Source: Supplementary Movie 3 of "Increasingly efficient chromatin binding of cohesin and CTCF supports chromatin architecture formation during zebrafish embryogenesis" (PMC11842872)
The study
The authors image single molecules of the cohesin subunit Rad21 and of CTCF in living zebrafish embryos, from the 64-cell stage onwards, to measure how they interact with chromatin.

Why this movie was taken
It is an example of interlaced time-lapse microscopy in one 64-cell-stage nucleus. The wild-type embryo was injected with mRNA for HaloTag-Rad21 (labelled with JF549 dye) and for GFP-Lap2β. Left: single HaloTag-Rad21 molecules. Right: Lap2β, a nuclear membrane marker. Exposures are 10 ms, separated by alternating dark times of about 0.2 s and 4 s; the printed clock runs from 0 to 42.08 s. Track colours: red, short (survives one 0.2 s dark time); grey, intermediate (survives only one long dark time); green, long (survives at least two). The blue circles (probably detected spots) and dashed outline (probably the tracking region) are not explained. Scale bar 5 µm.

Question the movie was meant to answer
How long do individual Rad21 molecules stay in place in a nucleus at this stage, and which binding classes do they fall into?

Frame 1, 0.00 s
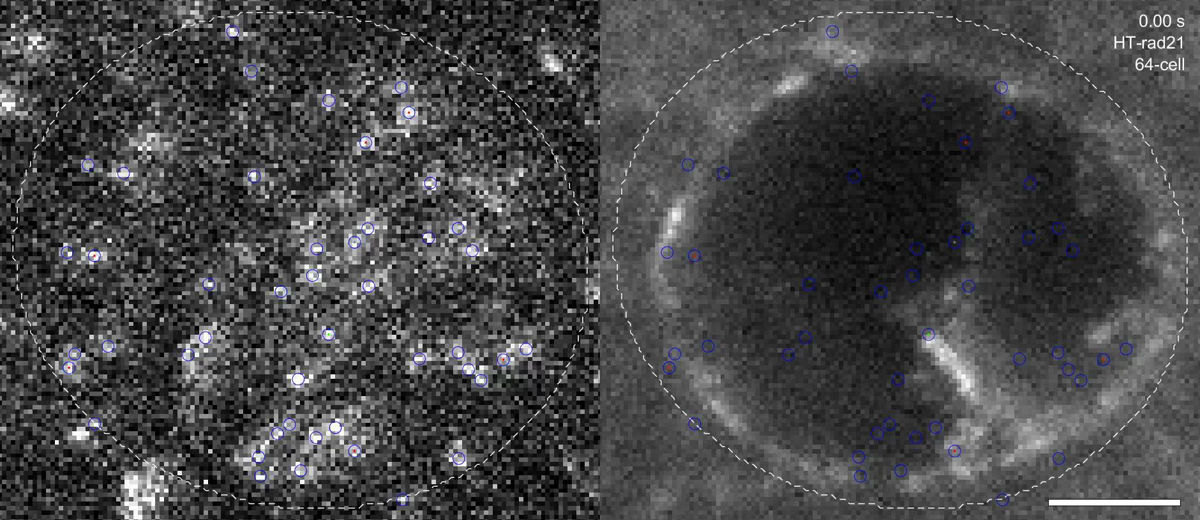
Cohesin is a ring-shaped complex that Rad21 helps close. In other systems, Nipbl supports its loading and loop extrusion on DNA, Wapl releases it, CTCF can halt it, and some rings hold sister chromatids together. A 64-cell zebrafish embryo runs fast cleavage cycles, mostly replication and mitosis, before major genome activation, so cohesin has only minutes to act in each interphase. The experiment asks how long single Rad21 molecules stay put: the short dark time picks up brief stops, and the long one picks up stable binding.

This nucleus is in interphase. Lap2β, an inner nuclear membrane protein, outlines an envelope about 20 by 17 µm across. A bright membrane sheet reaches inward from the rim, and a much fainter line continues from its inner end to the far rim, so a partition already crosses nearly the whole nucleus. It could be an infolding or a remnant of karyomeres, the separate chromosome-containing compartments that fuse after mitosis in early zebrafish embryos.

Rad21 appears as dozens of scattered spots over a haze that probably comes from moving or out-of-focus molecules. Some detections overlie the rim or lie just outside it, so not every spot need be on chromatin. One frame cannot show residence. The class marks draw on later frames: in the close-up, at least three molecules are classed as short-lived, and one long-lived molecule lies at the inner end of the sheet's bright part.

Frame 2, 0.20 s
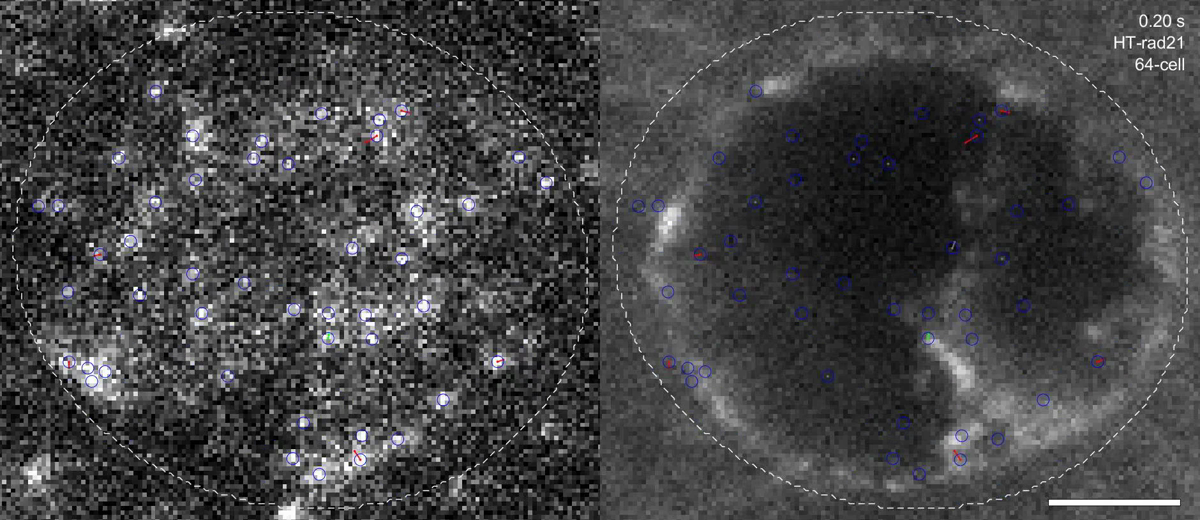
Most Rad21 molecules in this nucleus do not stay put for even a fifth of a second. Of 46 spots, only eight are linked across the dark time, and the rest are replaced by detections elsewhere. Most of this turnover is probably free or briefly stopped cohesin diffusing through the thin focal plane, since bleaching after one 10 ms exposure should remove few molecules.

Six of the linked molecules are classed as short. Several moved about 0.2-0.5 µm, more than the long-class molecule at the inner end of the bright membrane sheet, which shifted only about 0.15 µm, little more than probable localization error. Another linked molecule, beside the fainter part of the partition, shifted about 0.25 µm and is intermediate. Tight confinement suits attachment to chromatin, whereas the larger steps could be slow diffusion, or chance pairing of two molecules: spots this dense would give roughly four links per interval by chance alone.

The Lap2β envelope and its inward sheet hold their shape, so nuclear movement does not explain the turnover.

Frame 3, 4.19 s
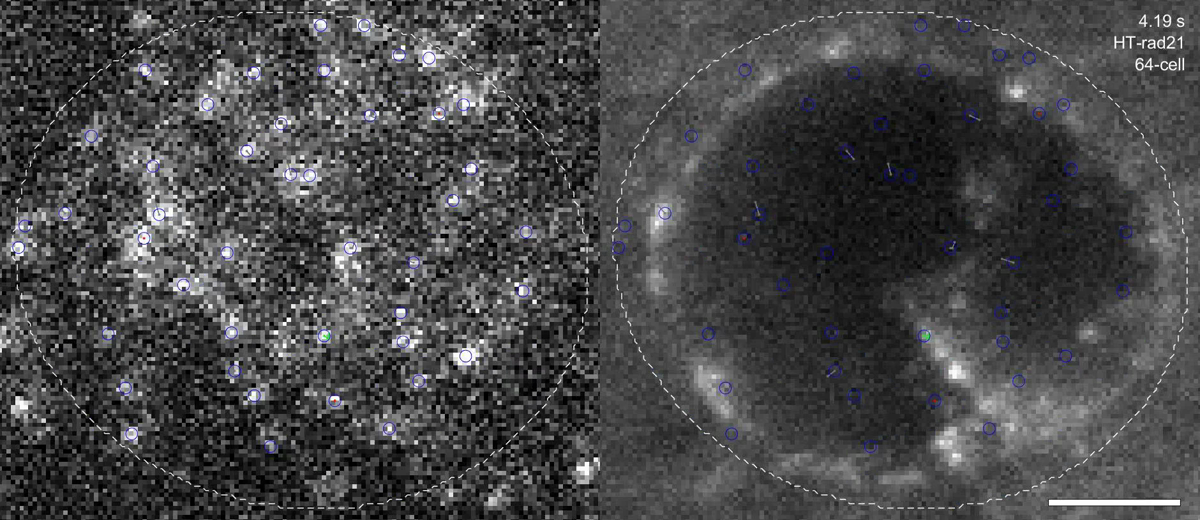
A small fraction of the Rad21 in this nucleus now passes a stricter test, staying findable across a 4 s dark time. Nine of 44 detections link back to the previous exposure: eight intermediate and the long-class molecule. The latter is only about 0.15 µm away, as expected for cohesin held on slowly jiggling chromatin. One intermediate molecule in the nuclear interior is similarly confined, at about 0.1 µm, whereas the others shifted 0.3-0.5 µm, one of them on the rim. Those could be on more mobile chromatin, but at this spot density roughly three links of that length could arise by chance.

The rest of the pool has turned over, including the cluster of detections at one side of the rim. Release, diffusion out of focus and bleaching cannot be separated here.

Unlike over 0.2 s, the Lap2β envelope has changed: the rim looks rounder and the inward sheet straighter, through remodelling or a slight shift in nuclear position. The fainter membrane beyond the long-class molecule has brightened a little.

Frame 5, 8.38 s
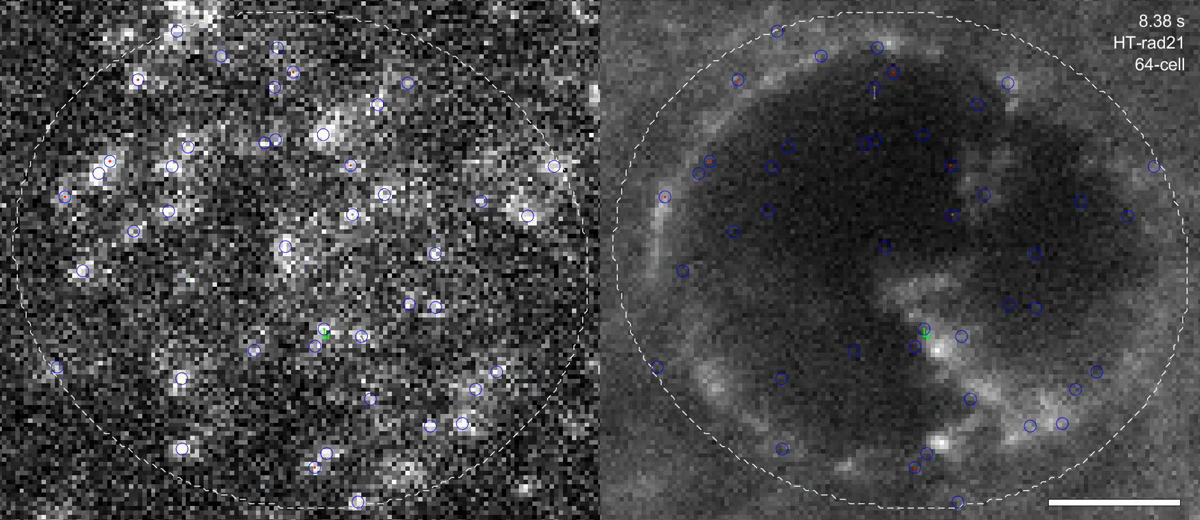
One Rad21 molecule now meets the long-binding criterion within the frames seen: the molecule beside the inward membrane sheet has lasted through both 4 s dark times, so at least about 8.4 s. It moved only 0.2-0.3 µm over this interval, consistent with a ring held on chromatin near the membrane, though one molecule cannot show whether it is extruding a loop or holding sister chromatids.

The intermediate class looks less secure. All but one of its links at 4.19 s ended within the next 0.2 s, too abruptly for a population bound for several seconds. This strengthens the chance-pairing explanation, although missed detections could contribute. The confined interior molecule lasted past that step, with a jump of nearly 0.4 µm, but is lost by 8.38 s. Over the second long dark time only three links form: the long-class molecule, an intermediate one displaced about 0.4 µm, and probably another that moved about 0.15 µm on the rim, where chromatin attachment is doubtful.

Lap2β still marks a closed interphase nucleus. The sheet's inner end has brightened and is now hooked, while the fainter line beyond it shows as a patch short of the far rim, fitting an incomplete partition, possibly karyomeric.

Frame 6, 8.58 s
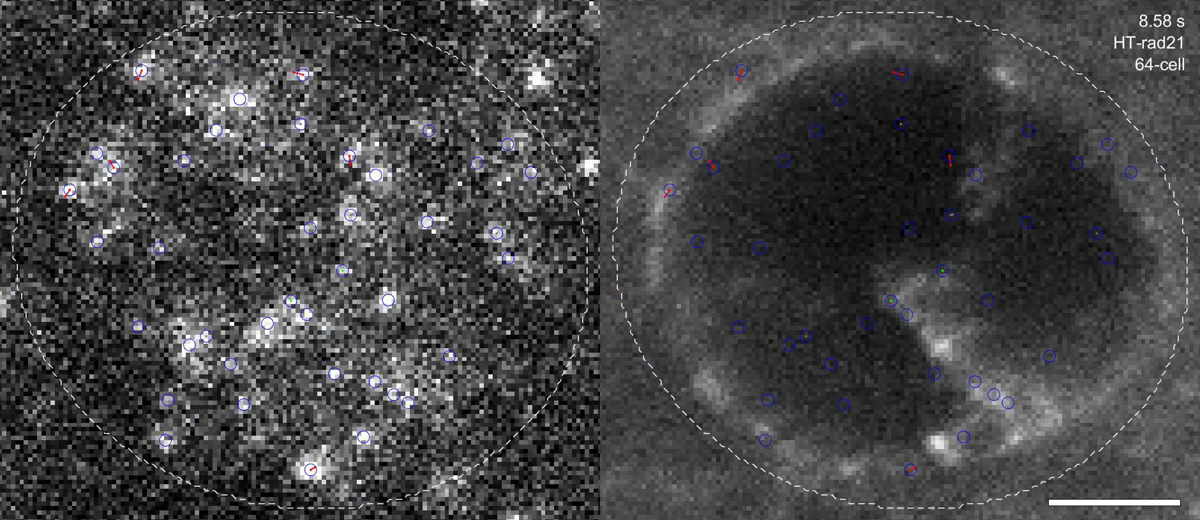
The longest-lasting Rad21 molecule drops out here: no detection follows the one beside the inward membrane sheet, so its observed stay ends between 8.38 and 8.58 s. This is a minimum, because it was already present at 0 s. Lap2β shows the envelope and sheet essentially fixed, arguing against a nuclear shift, but release, bleaching, focus loss or a missed detection all remain possible.

Turnover elsewhere is again rapid, with about seven of some 40 detections linked. Six are short-class and moved 0.2-0.4 µm; about half lie at or just outside the rim, making chromatin attachment doubtful for those. One intermediate molecule in the interior moved under 0.1 µm, as expected if chromatin holds it.

Two long-class molecules first appear near the hooked end of the sheet. They are about 2 µm from the lost one, so they are probably different molecules; their class depends on later frames.

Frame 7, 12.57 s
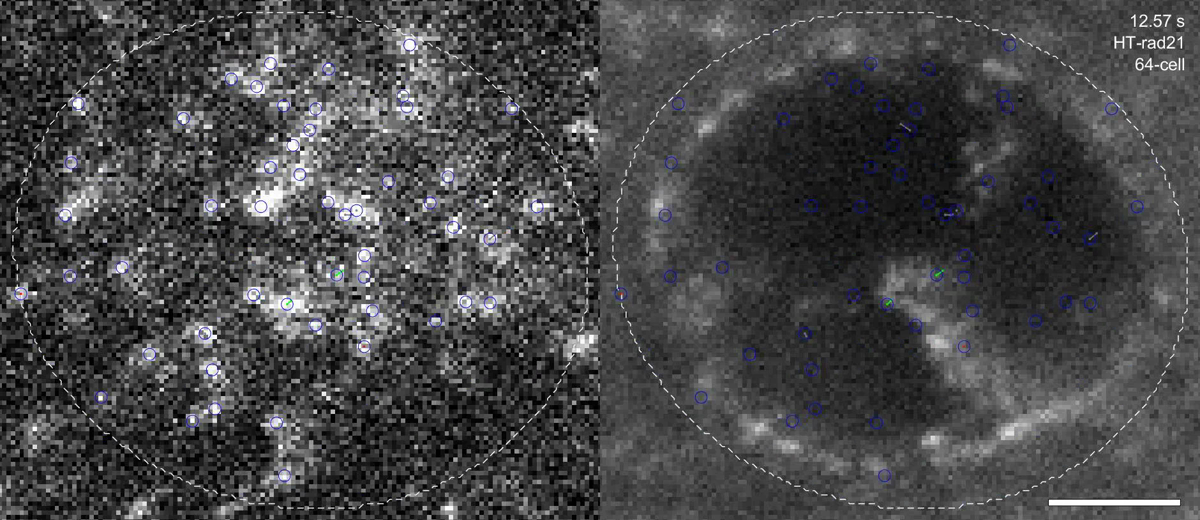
The two long-class Rad21 molecules beside the hooked membrane sheet each pass their first 4 s dark time, moving only about 0.28 and 0.14 µm. That fits cohesin held on jiggling chromatin. Both shifted in the same direction while the sheet's inner tip stayed nearly in place, so they may share a moving chromatin region, though two molecules cannot establish this. Their long status still depends on surviving another long gap.

Four other links form among about 50 detections, all intermediate. Two are tight. One, in the nuclear half behind the sheet, moved only about 0.15 µm and is good evidence of binding over this gap. The confined interior molecule moved about 0.2 µm, but two detections now lie near its old position, so its identity is uncertain. The other two shifted about 0.35-0.45 µm and could be chance pairings. Nearly all the remaining Rad21 has been replaced, consistent with a mainly mobile pool.

Lap2β still encloses the nucleus. The patch beyond the sheet now looks like a broken strand running to the nearby rim, and membrane begins to brighten just inside the rim on the other side of the nucleus. Both fit an incomplete partition, although a small focus change could also reveal them.

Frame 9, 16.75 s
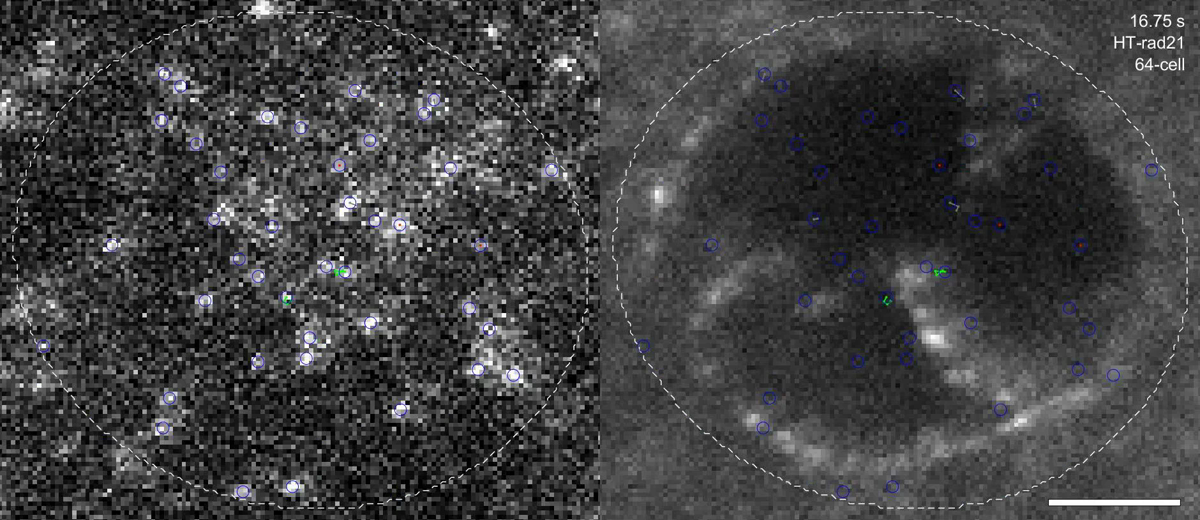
Two Rad21 molecules near the inner end of the membrane sheet now survive a second 4 s dark time, so each meets the long-binding criterion after at least 8.2 s. The support is unequal. One moved only about 0.2 µm since 12.76 s, as expected for cohesin held on chromatin. The other is linked across nearly 0.4 µm, with a rival detection equally close on the opposite side, so its continuity is less certain. They no longer move together, which weakens the earlier idea that they share a chromatin region.

Elsewhere Rad21 is again mostly replaced. Five intermediate links form: one in the interior shifted about 0.15 µm, consistent with binding, while four moved 0.3-0.45 µm and could be chance pairings.

Lap2β on the side of the nucleus opposite the sheet's base has kept brightening and now forms a curved membrane reaching inward, partly outlining a separate lobe, with a small patch beside it. Its build-up over successive long gaps fits a slow focal drift exposing an existing partition, perhaps between incompletely fused karyomeres, though membrane folding remains possible.

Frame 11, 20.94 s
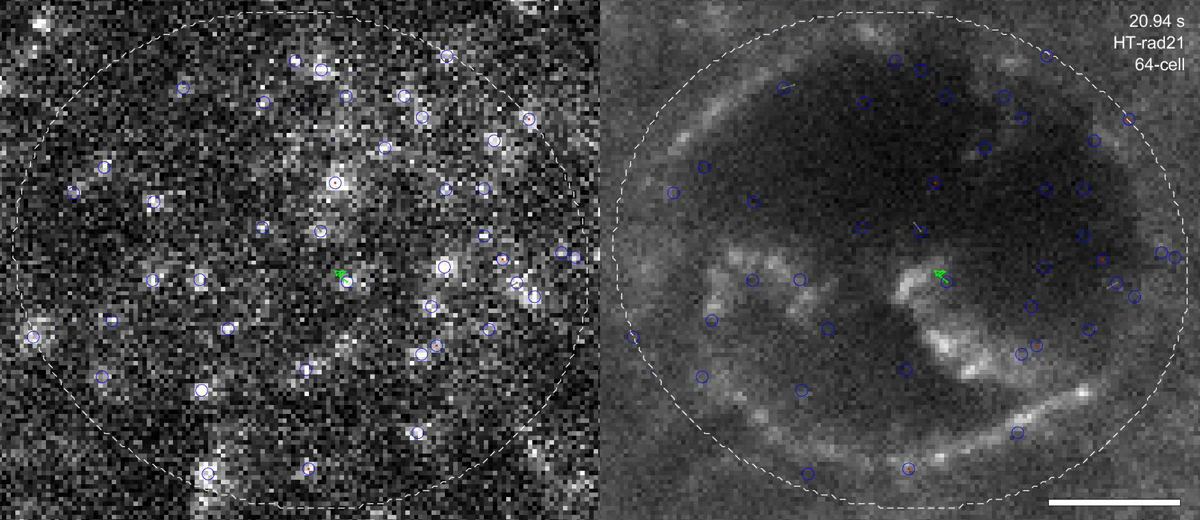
One Rad21 molecule near the hooked sheet tip has now lasted through three 4 s dark times, at least 12.4 s, while its partner was lost between 16.75 and 16.95 s. The lost molecule was the more tightly confined of the two, and Lap2β barely changed across that gap. Release and bleaching are both possible. The survivor first returned to its earlier footprint, supporting confinement, then moved about 0.45 µm over the long gap. It could be cohesin riding mobile chromatin, but that last link could also be a chance pairing.

The three visible short-class tracks moved 0.1-0.45 µm and ended before the next long exposure. At least three new intermediate links span about 0.4 µm, so they are weak evidence for binding.

Lap2β now shows the curved membrane as an arch that takes in the small patch beside it and faces the sheet across a gap of about 3 µm. Meanwhile the broken strand beyond the sheet's other side fades. One part of the partition leaving view as another enters suggests that the nucleus is drifting in focus, which could itself end some tracks.

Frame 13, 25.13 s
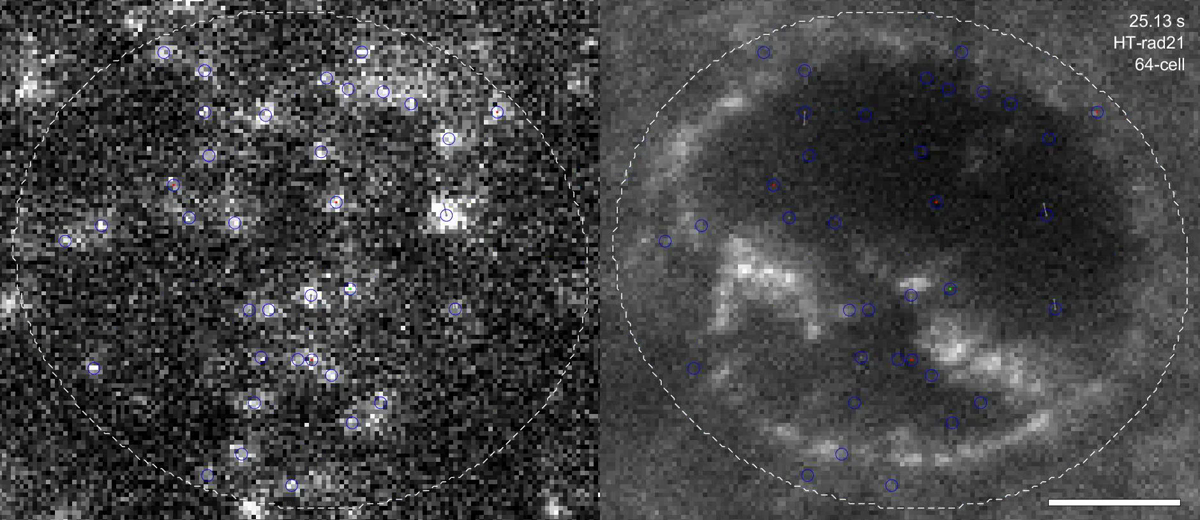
Cohesin's longest track in this nucleus ends between 20.94 and 21.14 s, when the Rad21 molecule near the hooked sheet has no successor. Its loss just after a 0.45 µm jump strengthens the chance-pairing explanation, so my earlier minimum of 12.4 s is safer as about 8.4 s, the span before that jump. By 25.13 s another long-class molecule appears about 0.3 µm from the lost position. It could be the same molecule after a missed detection, or a different one; its class rests on later frames.

Elsewhere, five short-class molecules persist over 0.2 s but not the next long gap. Three intermediate links span about 0.4-0.45 µm and show no tight confinement; a fourth, drawn close to the sheet's tip, moved about 0.27 µm. One ends in a bright, blurred spot absent before, making shared identity doubtful.

Lap2β shows the arch more sharply while the sheet's tip separates from its thickened body and faint patches appear between tip and arch. These may be parts of one perforated partition at changing focus, though remodelling remains possible.

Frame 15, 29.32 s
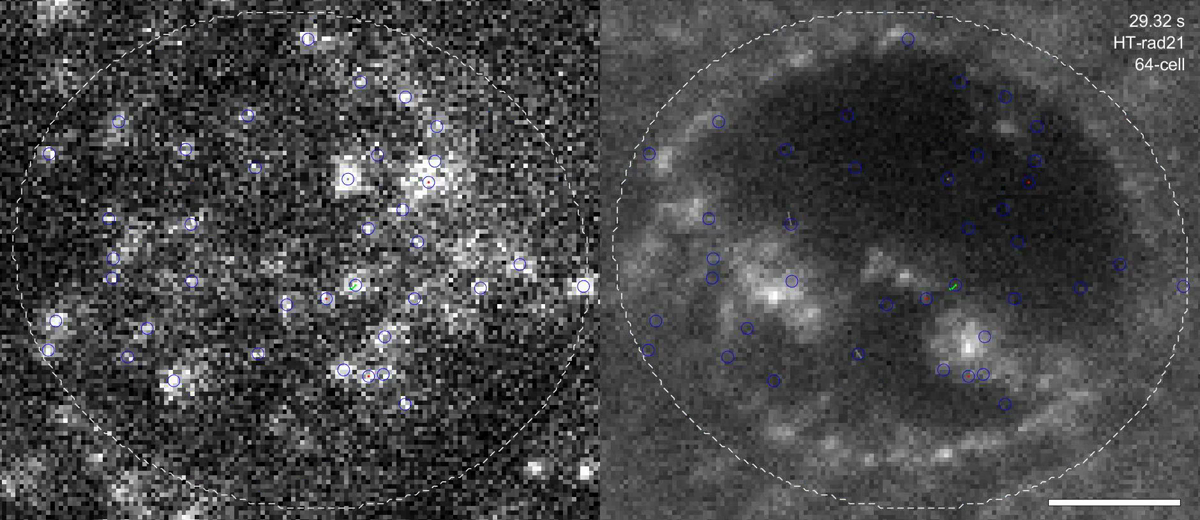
The long-class Rad21 molecule beside the partition passes both tests in this interval: it barely moves over 0.2 s and lies only about 0.2 µm away after the 4 s gap. Such confinement fits cohesin held on chromatin, and it may extend the stay tracked earlier nearby. Taken alone, it has lasted about 4.2 s and still needs a second long gap.

One intermediate molecule, between arch and sheet, shifts about 0.3 and then 0.15 µm, so it is plausibly bound; another link of roughly 0.45 µm is weaker. All four visible short-class tracks end before 29.32 s. The bright, blurred spot fades sharply within 0.2 s, and two others appear by 29.32 s, suggesting mobile clusters or overlapping molecules rather than stable binding sites.

Lap2β changes mainly over the long gap: arch and sheet body broaden, while the patches at the sheet's tip form a short strand. This fits an obliquely cut, perforated partition shifting in focus, though membrane remodelling remains possible.

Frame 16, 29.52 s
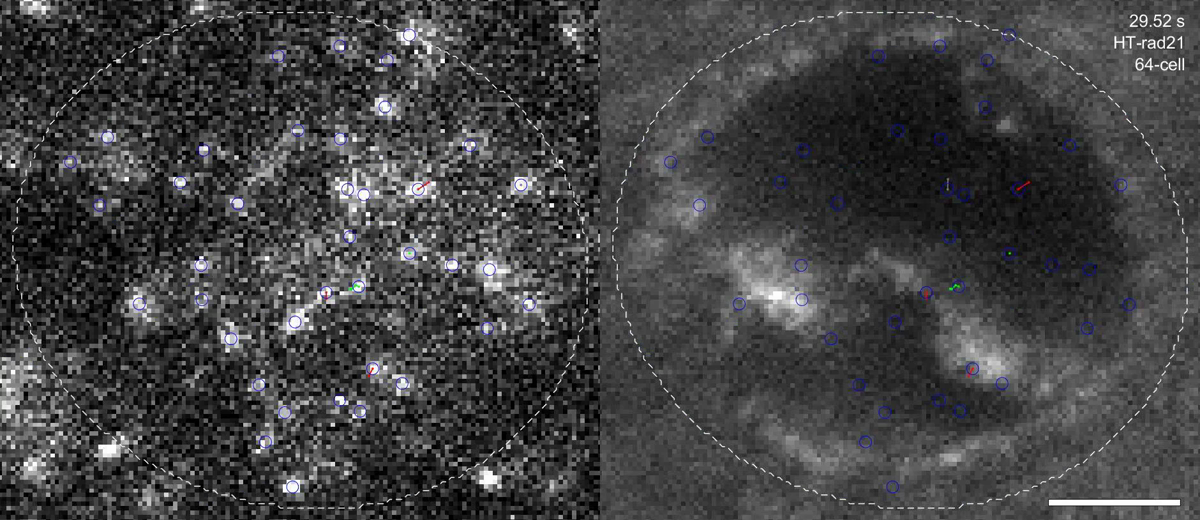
The long-class Rad21 molecule beside the partition stays held, shifting only about 0.15 µm while most of the pool turns over around it. That extends its own stay to about 4.4 s, as expected for cohesin on chromatin, but its second long gap still lies ahead. Another long-class molecule first appears deeper in the interior, with no earlier track to support it yet.

Four other links form among 39 detections. Three are short-class, moving 0.25-0.45 µm. The fourth, intermediate, arises where a bright, blurred spot now yields two detections, so its identity is uncertain. That spot and its bright neighbour both dim and shift, and a third bright spot vanishes, which further favours mobile clusters or overlapping molecules over stable sites.

Lap2β shows arch, tip strand and sheet body in the same places. Small differences in the strand and body are no larger than between the other exposures 0.2 s apart, so the membrane itself probably did not move and cannot explain the Rad21 turnover.

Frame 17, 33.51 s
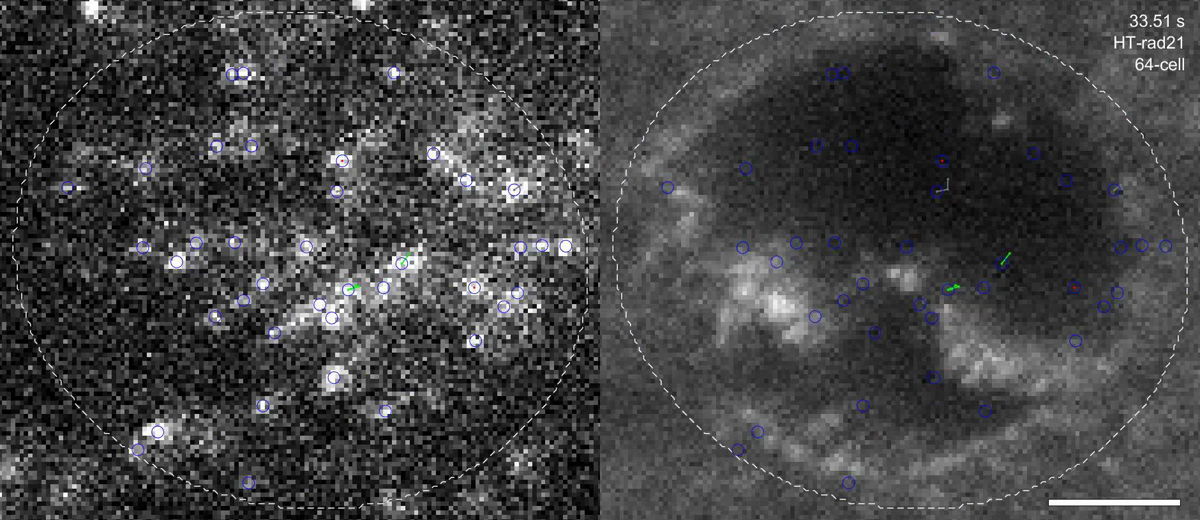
The Rad21 molecule beside the partition now meets the long-binding criterion in its own right, surviving a second 4 s dark time for an observed stay of about 8.4 s. Its latest step is about 0.4 µm, but it carries the molecule back to roughly where it was first detected at 25.13 s. A return like this suits cohesin tethered to chromatin that wobbles within a small territory, although chance pairing is possible because other detections lie nearby.

The other long-class molecule is less convincing: its first long gap spans about 0.5 µm. Two intermediate links form. One, about 0.4 µm, starts from a spot with two candidates; the other, about 0.3 µm, lies close to the rim. Nearly all the other detections, just under 40 in all, are new, consistent with a mostly mobile pool.

Lap2β keeps the same arrangement of arch, tip strand and sheet body, with a weakly marked gap of about 1 µm still separating tip from body. No opening or closing of that gap is clear, so membrane fusion need not be invoked.

